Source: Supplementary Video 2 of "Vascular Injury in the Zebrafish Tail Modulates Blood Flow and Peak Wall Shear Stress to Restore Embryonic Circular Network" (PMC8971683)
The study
The authors cut about 100 µm off the tail of zebrafish embryos at 3 days post fertilization, which severs the vascular loop at the tail end, and follow blood flow and vessels over the next 4 days.

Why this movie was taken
To look at blood flow together with the arterial network. Single panel, labelled 0 dpa (days post amputation): a grey transmitted-light view of the tail, with red flt1:tdTomato marking arterial endothelium. Blood cells carry no evident colour label here. Printed labels: DLAV (dorsal longitudinal anastomotic vessel), SeA and SeV (segmental artery and vein), DA (dorsal aorta), PCV (posterior cardinal vein). Two white arrows are not explained. The blunt end at right is presumably the cut. No drug treatment is printed. Frame interval, clock and scale are not given; the red signal may be a superimposed still image.

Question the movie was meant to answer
Where, and in which direction, does blood move in the labelled vessels of the amputated tail at this stage?

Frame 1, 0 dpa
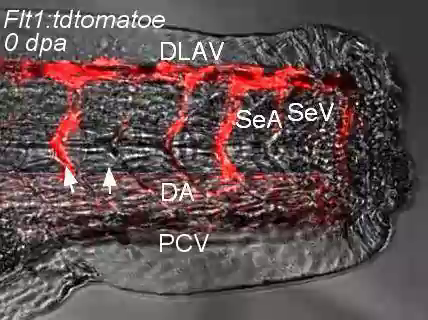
In this tail, blood normally leaves the heart along the dorsal aorta (DA), runs toward the tail tip, turns back through a terminal loop and returns in the posterior cardinal vein (PCV). A parallel route climbs the segmental arteries (SeA) to the DLAV along the back and descends through segmental veins (SeV) to the PCV. Amputation removes the terminal loop, so aortic blood has lost its usual turn-around. The film asks whether it stalls in the stump or is shunted through the segmental vessels, and which way it runs.

At 0 dpa the stump is freshly wounded: tissue at the blunt end is ragged, with rounded cells bulging out and the fin fold puckered beside it. The trunk network nearby still looks largely intact. flt1:tdTomato is strong in the DLAV and several segmental vessels, marking arterial-type endothelium, and one labelled vessel persists close to the cut. The DA is only weakly labelled, and the PCV shows little signal. One arrow marks a strongly labelled segmental vessel, probably an SeA; the other marks a faint one, possibly an SeV. The reporter shows endothelial identity, not perfusion, so flow and its direction must come from moving blood cells in later frames.

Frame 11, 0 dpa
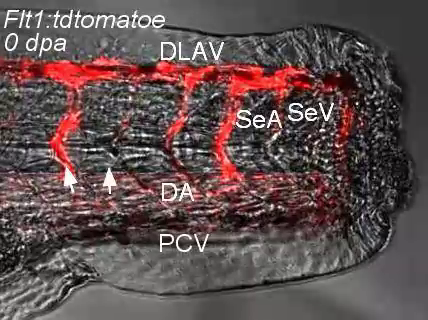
Blood in this stump is moving, and the first arrowed segmental vessel carries it dorsally. In the paler gap just below the DLAV, a refractile blood cell climbs by about a tenth of the vessel's height and slows, while another appears at the vessel's ventral base, just above the arrow. Flow from the DA side to the DLAV makes this vessel an SeA by function. Headward of its junction, several bodies in the DLAV move toward the head. Over the same moments, the column of blood in the DA, headward of this SeA, slides slightly headward, which is probably recoil between heartbeats in an aorta that has lost its outlet.

No cell can be followed in the faint second-arrow vessel or in the PCV. The flt1:tdTomato pattern and wound edge stay fixed, without visible bleeding.

One caution on the earlier note: the label over the DA starts at a ruler-straight edge, suggesting a separately adjusted overlay, so its weakness may not reflect low flt1 reporter expression.

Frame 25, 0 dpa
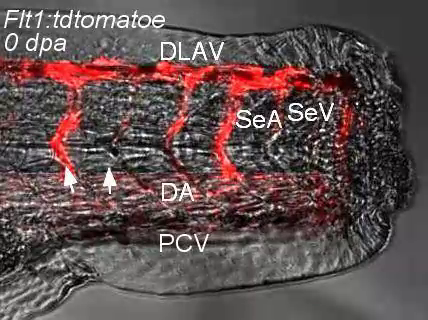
Blood climbs the first arrowed SeA in steps timed by the aorta. The DA column keeps slipping headward at first, then reverses and surges tailward near the end of the interval, as expected of a heartbeat pushing into a vessel with little outlet. The two cells in the SeA wait during the recoil and move with the surge: the upper one passes from the paler gap to the DLAV, while the lower one jumps up the ventral limb toward the bend. In the DLAV headward of this SeA, several bodies continue toward the head, so part of the aortic blood is being shunted dorsally and back along the trunk.

The faint vessel above the second arrow shows no such transit. The small dark body at its chevron bend stays there, as a pigment cell or lodged blood cell would; melanophores commonly lie along the horizontal myoseptum. The PCV shows no cell that can be followed, and the wound edge is unchanged.

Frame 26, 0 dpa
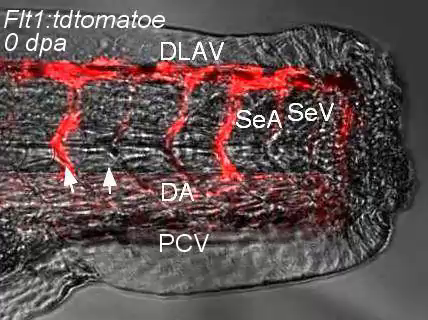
This single step falls within the aortic surge: blood in the DA, headward of the first arrowed SeA, shifts slightly further tailward. In that SeA the lower blood cell is just short of the bend, on its way dorsally. Muscle, fin fold and the rest of the DA-PCV band also change texture in the same step, which is probably a compression refresh, so only the aortic shift that continues before and after it is taken as blood movement.

Near the SeV label, a chevron of bright, refractile grains holds its place. It follows the bend of the segment, so it is probably a myotome boundary or the wall of a weakly labelled segmental vessel rather than a train of travelling blood cells. The dark body above the second arrow also remains at its bend, which favours a fixed pigment cell or a lodged blood cell over one in transit. The flt1:tdTomato-labelled network and wound edge are unchanged.

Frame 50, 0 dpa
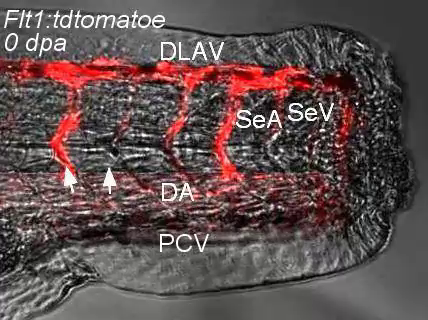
The aorta completes a push and a recoil while the first arrowed SeA keeps the blood it gains. The DA column finishes its tailward surge, slides most of the way back, and then starts another surge. The regular rhythm is probably the heartbeat, and the back-and-forth suits a vessel whose terminal outlet has been cut. In the SeA, the blood cell from the ventral limb rounds the bend during the first surge and then waits just above it through the recoil, without falling back. In the DLAV headward of the SeA, dark and bright bodies travel toward the head, so the dorsal detour is perfused.

Tailward of this SeA, the DA texture rocks with the same beat over a shorter distance and without clear net progress, as blood in a dead end would. The dark body in the faint second-arrow vessel stays at its bend, and no cell can be followed in the PCV.

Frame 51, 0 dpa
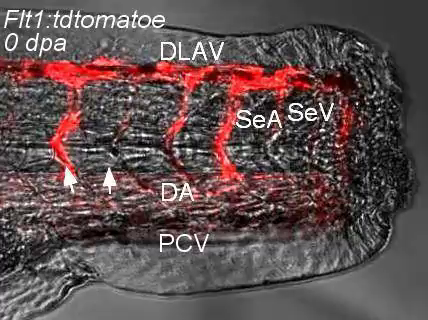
A new aortic surge is under way in this single step: the DA column headward of the first arrowed SeA moves slightly tailward. In that SeA, the blood cell that waited just above the bend is still there as the push arrives. Other tissues change texture in the same step, probably through a compression refresh, so their new grain says nothing about flow.

Beneath the labelled SeA, closer to the cut, several oblique streaks keep roughly their place. This part of the axial band is therefore probably stationary tissue, vessel wall or blood that is barely moving. Near the cut end of the DA and PCV, no cell can be followed turning from artery to vein or backing away from the wound. The refractile chevron near the SeV and the dark body above the second arrow also stay put. Visible transport is thus confined to the headward DA, the first arrowed SeA and the DLAV headward of it.

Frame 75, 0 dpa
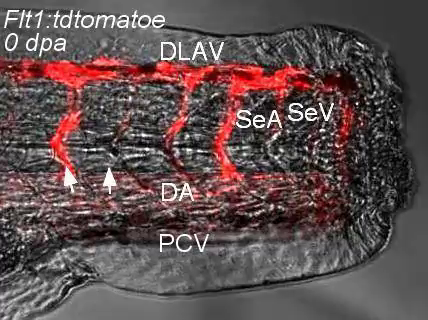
The first arrowed SeA takes on more aortic blood with this beat. As the DA column finishes its tailward surge, two new cells enter the SeA at its ventral base, one after the other, and climb the ventral limb to below the bend. They stop there while the DA column recoils headward. Higher up, a cell reappears at the lower end of the paler gap beneath the DLAV; it is probably the one that had waited above the bend and then passed behind strong flt1:tdTomato label. In the DLAV, a bright body moves headward from this junction's side.

The dark body at the bend of the faint second-arrow vessel does not rise or fall with the rhythm, and no cell enters the stretches on either side. It is therefore more likely a fixed pigment cell or lodged blood cell than one rocking with the heartbeat. No transport can be followed in the PCV. If the tdTomato layer is a superimposed still, its constancy says nothing about vessel pulsation.

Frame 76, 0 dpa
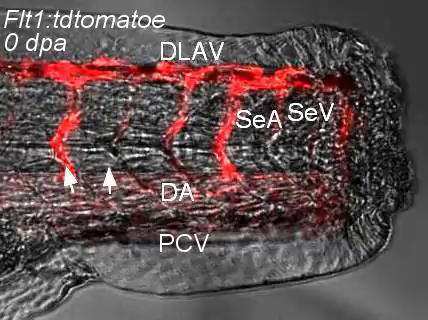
The next aortic surge is beginning: the DA column headward of the first arrowed SeA shifts slightly tailward in this single step, while the cells waiting in that SeA stand below its bend and at the lower end of the paler gap. The dark body at the bend of the faint second-arrow vessel keeps its place. Dark patches along the PCV change contrast together with muscle and fin fold, so this is probably a compression refresh and not venous flow.

The anatomy bears on the faint vessel's identity. A weakly flt1:tdTomato-labelled oblique segment enters the axial band just headward of the DA label and is probably this vessel's ventral limb. If so, some reporter extends toward its axial connection, so faint label alone is a poor reason to call it an SeV. An SeV would also cross this level to reach the PCV, so only cells seen climbing or descending would settle its role, and none is visible there.

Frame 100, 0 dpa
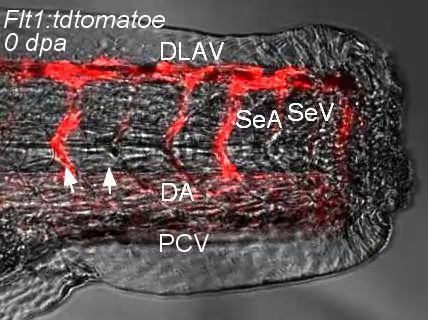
One heartbeat's push moves a whole file of cells up the first arrowed SeA. As the DA column surges tailward, the two cells in the ventral limb round the bend and gather just above it, the cell at the lower end of the paler gap crosses most of that gap toward the DLAV, and a new cell enters at the base and climbs the ventral limb. When the DA column slides back headward, these cells halt but do not fall back appreciably. The SeA thus behaves as the open outlet that lets some aortic blood advance while the rest recoils. A dark body in the DLAV travels headward from near the SeA junction.

At the bend of the faint vessel above the second arrow, the dark body and the fleck beside it vary only as much as nearby muscle. No cell can be followed in the PCV or near the cut, and no blood is seen escaping at the wound, though this does not show that the cut vessels have sealed.

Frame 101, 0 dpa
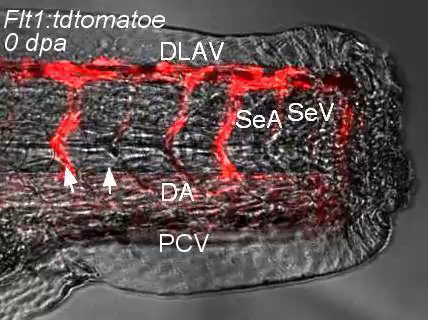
The DA column starts another tailward surge in this single step, while the cells in the first arrowed SeA are still waiting: one near the DLAV, others above the bend and one in the ventral limb. This SeA is the detour for which blood transport can be seen.

The labelled SeA nearer the cut also joins the axial band at its base and the DLAV at its top, so it offers a second route on anatomy. No cell is seen entering, climbing or leaving it, and strong flt1:tdTomato label could hide one. Beneath it, grain changes between oblique streaks that hold their place, but muscle changes in the same step, so this is no evidence of flow there. The refractile chevron by the SeV keeps most of its pattern.

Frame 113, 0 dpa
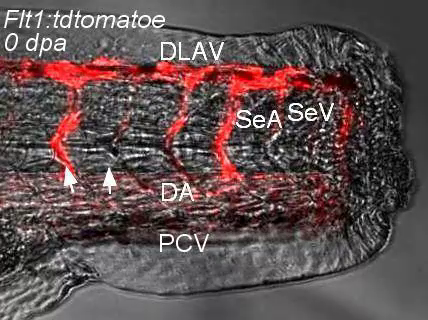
Blood passes from the first arrowed SeA to the DLAV during this aortic surge. Just below the DLAV, the SeA's flt1:tdTomato signal thins into two parallel lines with a greyer centre, probably the endothelial walls on either side of the lumen. A cell that had waited in this gap moves up through it to the DLAV as the DA column advances tailward. Behind it, a second cell leaves its place above the bend for the lower end of the gap, a third climbs the ventral limb and rounds the bend, and a new one enters at the base toward the end. A dark body in the DLAV keeps moving headward, so the blood that rises here returns along the back of the trunk.

A pale edge beside the ventral limb stays in place while cells pass it, and is probably vessel wall or a myotome boundary. The dark body in the neighbouring faint vessel stays at its bend.

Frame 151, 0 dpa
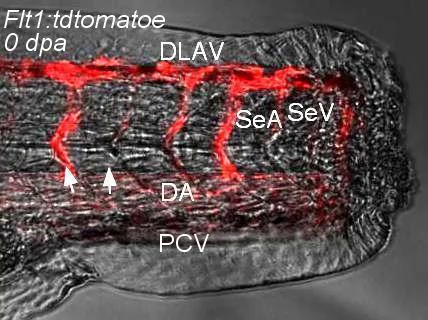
Aortic blood continues to be passed stepwise up the first arrowed SeA. The DA column recoils, surges tailward and recoils again. On the surge, two cells rise one behind the other into the paler gap beneath the DLAV, and a cell in the ventral limb rounds the bend. During the following recoil they stand almost still; the pair in the gap may slip back very slightly, so the SeA feels the aortic pressure fall without losing what it gained. A body in the DLAV moves steadily headward throughout. The direction of these cells agrees with the dorsally pointing first arrow.

A rounded dark patch in the PCV side of the axial band, ventral to the second arrow, keeps its place, so it is probably a melanophore or a pocket of stationary blood. The dark body at the bend of the faint vessel also stays put. Where the vessel just headward of the labelled SeA meets the DA, a small spot rocks with the same beat, without a cell climbing from it.

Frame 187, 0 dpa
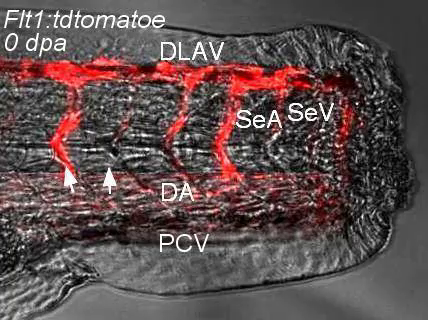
The first arrowed SeA delivers further cells to the DLAV. As the DA column surges tailward, the two cells in the paler gap climb in file, pause near the top through the recoil, and reach the DLAV as the next surge begins. Another cell moves into the lower end of the gap behind them, and a fresh one enters at the ventral base. The body in the DLAV continues headward until it is lost to view. The dark body and bright fleck in the faint second-arrow vessel only flicker in place, as the surrounding muscle does.

The last flt1:tdTomato-labelled vessel before the cut runs from near the DLAV's end toward the stump of the axial vessels. If open, it would be the shortest remaining link between them, and perhaps a route around the lost loop. No cell is seen passing along it, and its patchy label cannot show whether the lumen is continuous, so that role is a guess.

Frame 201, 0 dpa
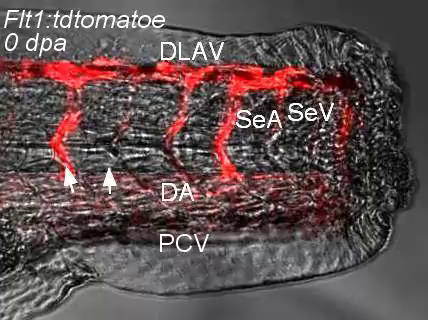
Blood in the first arrowed SeA keeps climbing for a short while after the aortic push has ended. The DA column reaches its most tailward point near the start and then slides back headward, yet one cell rises through the paler gap and two cells, entering one after the other at the base, climb the ventral limb. All of them slow to a halt as the recoil proceeds. Forward flow outlasting the aortic push suggests that the SeA drains into the lower-pressure DLAV while the DA relaxes, though no pressure is measured here.

The dark body at the bend of the faint vessel stays in place. At the end of the interval the muscle and even the fin fold, which has no labelled vessels, shift in texture together, so changes along the venous side are probably a compression refresh. The rounded dark patch on the PCV side loses its smooth outline in that step, so its earlier fixity may have been partly a compression effect. The wound edge shows no bleeding.

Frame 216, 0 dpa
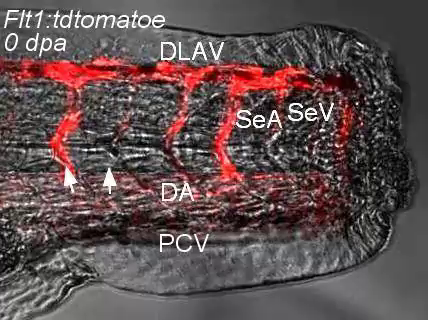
An aortic surge again drives cells up the first arrowed SeA. After the end of its recoil the DA column moves tailward, and the two cells in the ventral limb are carried to and around the bend, while the leading cell in the paler gap rises to the DLAV and another moves up into the gap behind it. Since cells leave at the top and follow from below, this is net flow from artery to DLAV and not oscillation within the vessel.

Closer to the cut, the oblique streaks and main dark patches of the DA-PCV band do not change, although compression could hold faint texture artificially. The small spot at the base of the vessel just headward of the labelled SeA moves with the beat but sends no cell upward. The dark body in the faint second-arrow vessel does not change at all while the neighbouring SeA is flowing, so no blood movement is evident there.

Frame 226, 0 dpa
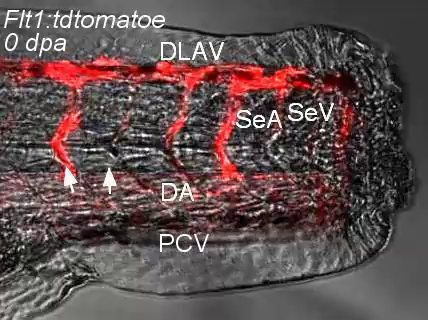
The aorta recoils after its push, and cells in the first arrowed SeA come to rest at higher positions than before. The DA column slides headward, while one cell settles in the paler gap below the DLAV, another settles just above the bend, and the cell ahead of them is already at the DLAV junction. Aortic recoil thus does not draw these cells back out of the SeA.

The interval ends with a single step in which the axial band, muscle and even the edges of the flt1:tdTomato-labelled vessels change together. Blood cells could not alter all these tissues at once, so this is most likely a compression refresh. The dark body at the bend of the faint segmental vessel keeps its place through it, though its outline becomes less sharp. Its fixed position favours a pigment cell or a lodged blood cell. The PCV shows no movement that can be followed.

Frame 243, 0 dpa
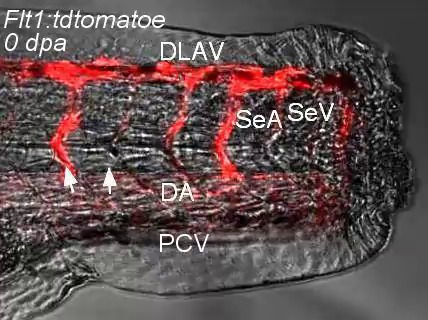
The next heartbeat sends another cell through the first arrowed SeA toward the DLAV. The DA column ends its recoil and surges tailward, and the cell waiting in the paler gap climbs most of the way to the DLAV. Below it, the cell that had stopped just above the bend moves on and disappears behind the dense flt1:tdTomato label of the middle stretch. In the DLAV, a dark body headward of the junction moves toward the head, so the detour remains perfused.

The dark body at the bend of the faint second-arrow vessel shows no visible change while this surge passes, which argues against a cell rocking with the heartbeat and for a fixed pigment cell or lodged blood cell. The first arrow points along a vessel in which blood does climb; the second points at one where none is seen to move, so the arrows may contrast the two vessels, but that is a guess.

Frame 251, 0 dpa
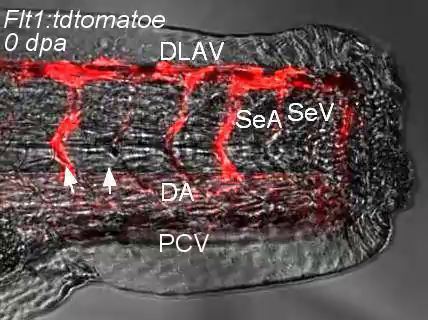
Blood in the DA recoils headward while the last cell of this file finishes its climb: in the first arrowed SeA it eases from the top of the paler gap into the DLAV junction. Below it, another cell comes into view at the upper edge of the dense flt1:tdTomato label, where the gap begins, probably one that had passed behind the label. The dark body in the DLAV goes on moving headward. The SeA therefore carries a sparse series of cells, which explains why it can look empty at a single moment.

At the end of the interval the axial band, muscle and avascular fin fold all change texture together, probably a compression refresh and not a surge. The dark body at the bend of the faint vessel changes outline only in that same step, so its altered shape is no evidence of a moving cell.

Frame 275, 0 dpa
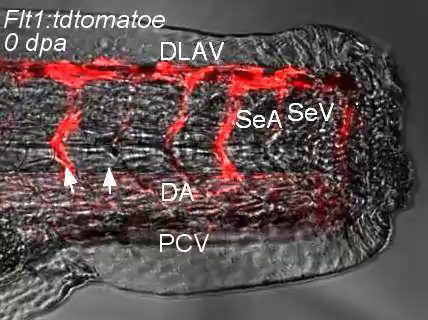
A further aortic surge pushes two cells through the paler gap of the first arrowed SeA. The DA column recoils, then surges tailward, then begins to slip back. During the surge the cell waiting at the lower end of the gap climbs nearly to the DLAV, a second cell follows it halfway, and a new cell enters the ventral base and climbs toward the bend. They then hold position through the recoil. Entry from the DA on a surge, with pauses between surges, has now recurred over many beats, so the detour is sustained pulsatile flow.

A dark body in the DLAV moves headward in the early part of the interval. The dark body in the faint second-arrow vessel shows no change, neither rocking nor advancing, and no cell appears on either side of it. No venous return can be followed in the PCV.

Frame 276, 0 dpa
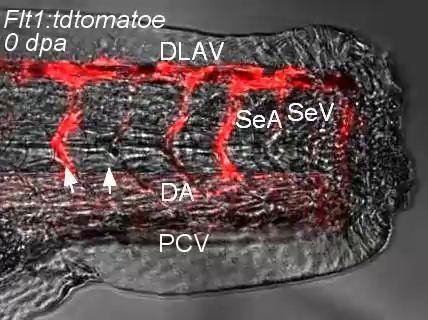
The aorta is in its recoil: in this single step the DA column headward of the first arrowed SeA slips slightly headward, and the cells in that SeA hold their places in the paler gap and ventral limb. The muscle and the avascular fin fold change texture in the same step, so compression probably accounts for the rearranged bright grains beneath the labelled SeA. The refractile chevron near the SeV still holds its bend, as a myotome boundary or vessel wall would.

The DLAV's flt1:tdTomato label encloses darker stretches around its junction with the labelled SeA. These could be lumen or the space between its two sides, since the DLAV is a paired vessel in zebrafish embryos. No blood cell can be followed through this tailward part, in contrast to the DLAV headward of the first arrowed SeA, which carries cells toward the head.

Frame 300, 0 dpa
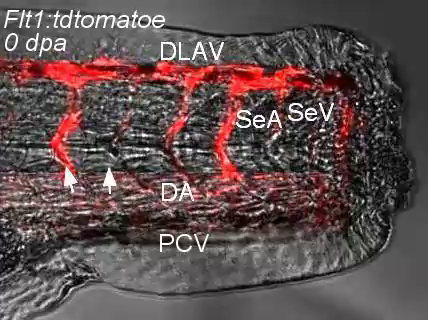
The film closes with the same cycle. The DA column ends its recoil, surges tailward and starts to slip back. In the first arrowed SeA the cells in the paler gap are driven up to the DLAV, and the cell in the ventral limb rounds the bend and stops there. A dark body in the DLAV headward of the junction moves toward the head. Blood thus runs from the DA up this SeA and back along the DLAV, advancing with each surge and waiting between surges.

The DA tailward of this SeA mostly rocks with the beat, as a blind-ended column would. The dark body at the bend of the faint second-arrow vessel stays unchanged throughout, so it is better read as a pigment cell or lodged blood cell than as passing cells. Nothing can be followed in the labelled SeA, the vessel beside the cut or the PCV. Sparse or low-contrast flow could be missed there, so stasis is likely but not proven.

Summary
In the zebrafish tail, blood normally runs tailward in the DA and returns in the PCV through a terminal loop, with a parallel path up the SeAs, along the DLAV and down SeVs. Amputation removes the loop. At 0 dpa, the stump's aortic blood mostly rocks, and one segmental artery drains part of it dorsally.

Headward of the first arrowed vessel, the DA column surges tailward and slides back in about 11 regular cycles, one every 26–27 frames, probably the heartbeat. It regains only about a third of each surge as net tailward progress. Beyond that vessel, the DA rocks over a shorter distance with no clear net advance. In the vessel, about eight blood cells enter at the base during the film. They climb round the bend and through the paler gap to the DLAV, moving with each surge and for a short time after it, then waiting. Bodies in the DLAV headward of the junction move toward the head.

The flt1:tdTomato layout and ragged wound do not change, and no bleeding is seen. Most other texture changes are compression. The frame interval is unknown; at the roughly 160 beats per minute reported for wild-type 2-day embryos [PMC10721208], the film would span about four seconds.

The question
Blood moves from the DA, dorsally up the first arrowed vessel, which therefore works as an SeA, and then headward in the DLAV. In the DA itself it moves tailward with each surge and headward between surges, with a small net tailward gain that ends at or near this SeA. No cell can be followed in the faint second-arrow vessel, the labelled SeA nearer the cut, the vessel beside the cut, the tailward DLAV or the PCV. A spot at the base of the vessel just headward of the labelled SeA rocks with the beat but sends no cell upward. Where the diverted blood re-enters the vein lies outside what can be seen. Absence in low-contrast vessels is not proof of stasis, but the companion 2 dpa and 4 dpa films show clear PCV movement, so strong venous flow here would probably have been visible.

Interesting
1. The SeA turns rocking into one-way flow: its cells advance with the surge and barely slip back while the DA recoils. Probably the DLAV offers a lower-pressure outlet, while the cut DA is blocked beyond it. Confidence in the flow pattern is high, in the pressure explanation moderate. Ablating this SeA should leave the DA column rocking with less net gain, or shift flow to the next open SeA.

2. A flt1:tdTomato-labelled vessel beside the cut spans much of the distance from DLAV to axial vessels, with no visible flow at 0 dpa. In the 2 dpa and 4 dpa films a similarly placed vessel carries moving blood, so it may open as a new link. Confidence is low to moderate, since the same embryo and vessel are not established. Daily microangiography of one animal would test this.

3. The faint second-arrow vessel holds a dark body that neither travels nor rocks with the beat. It is a pigment cell or a lodged blood cell, so whether this vessel is a closed SeA or an SeV stays open. High-speed imaging of gata1:DsRed-labelled red cells with a spectrally distinct endothelial reporter in pigment-suppressed embryos would decide.

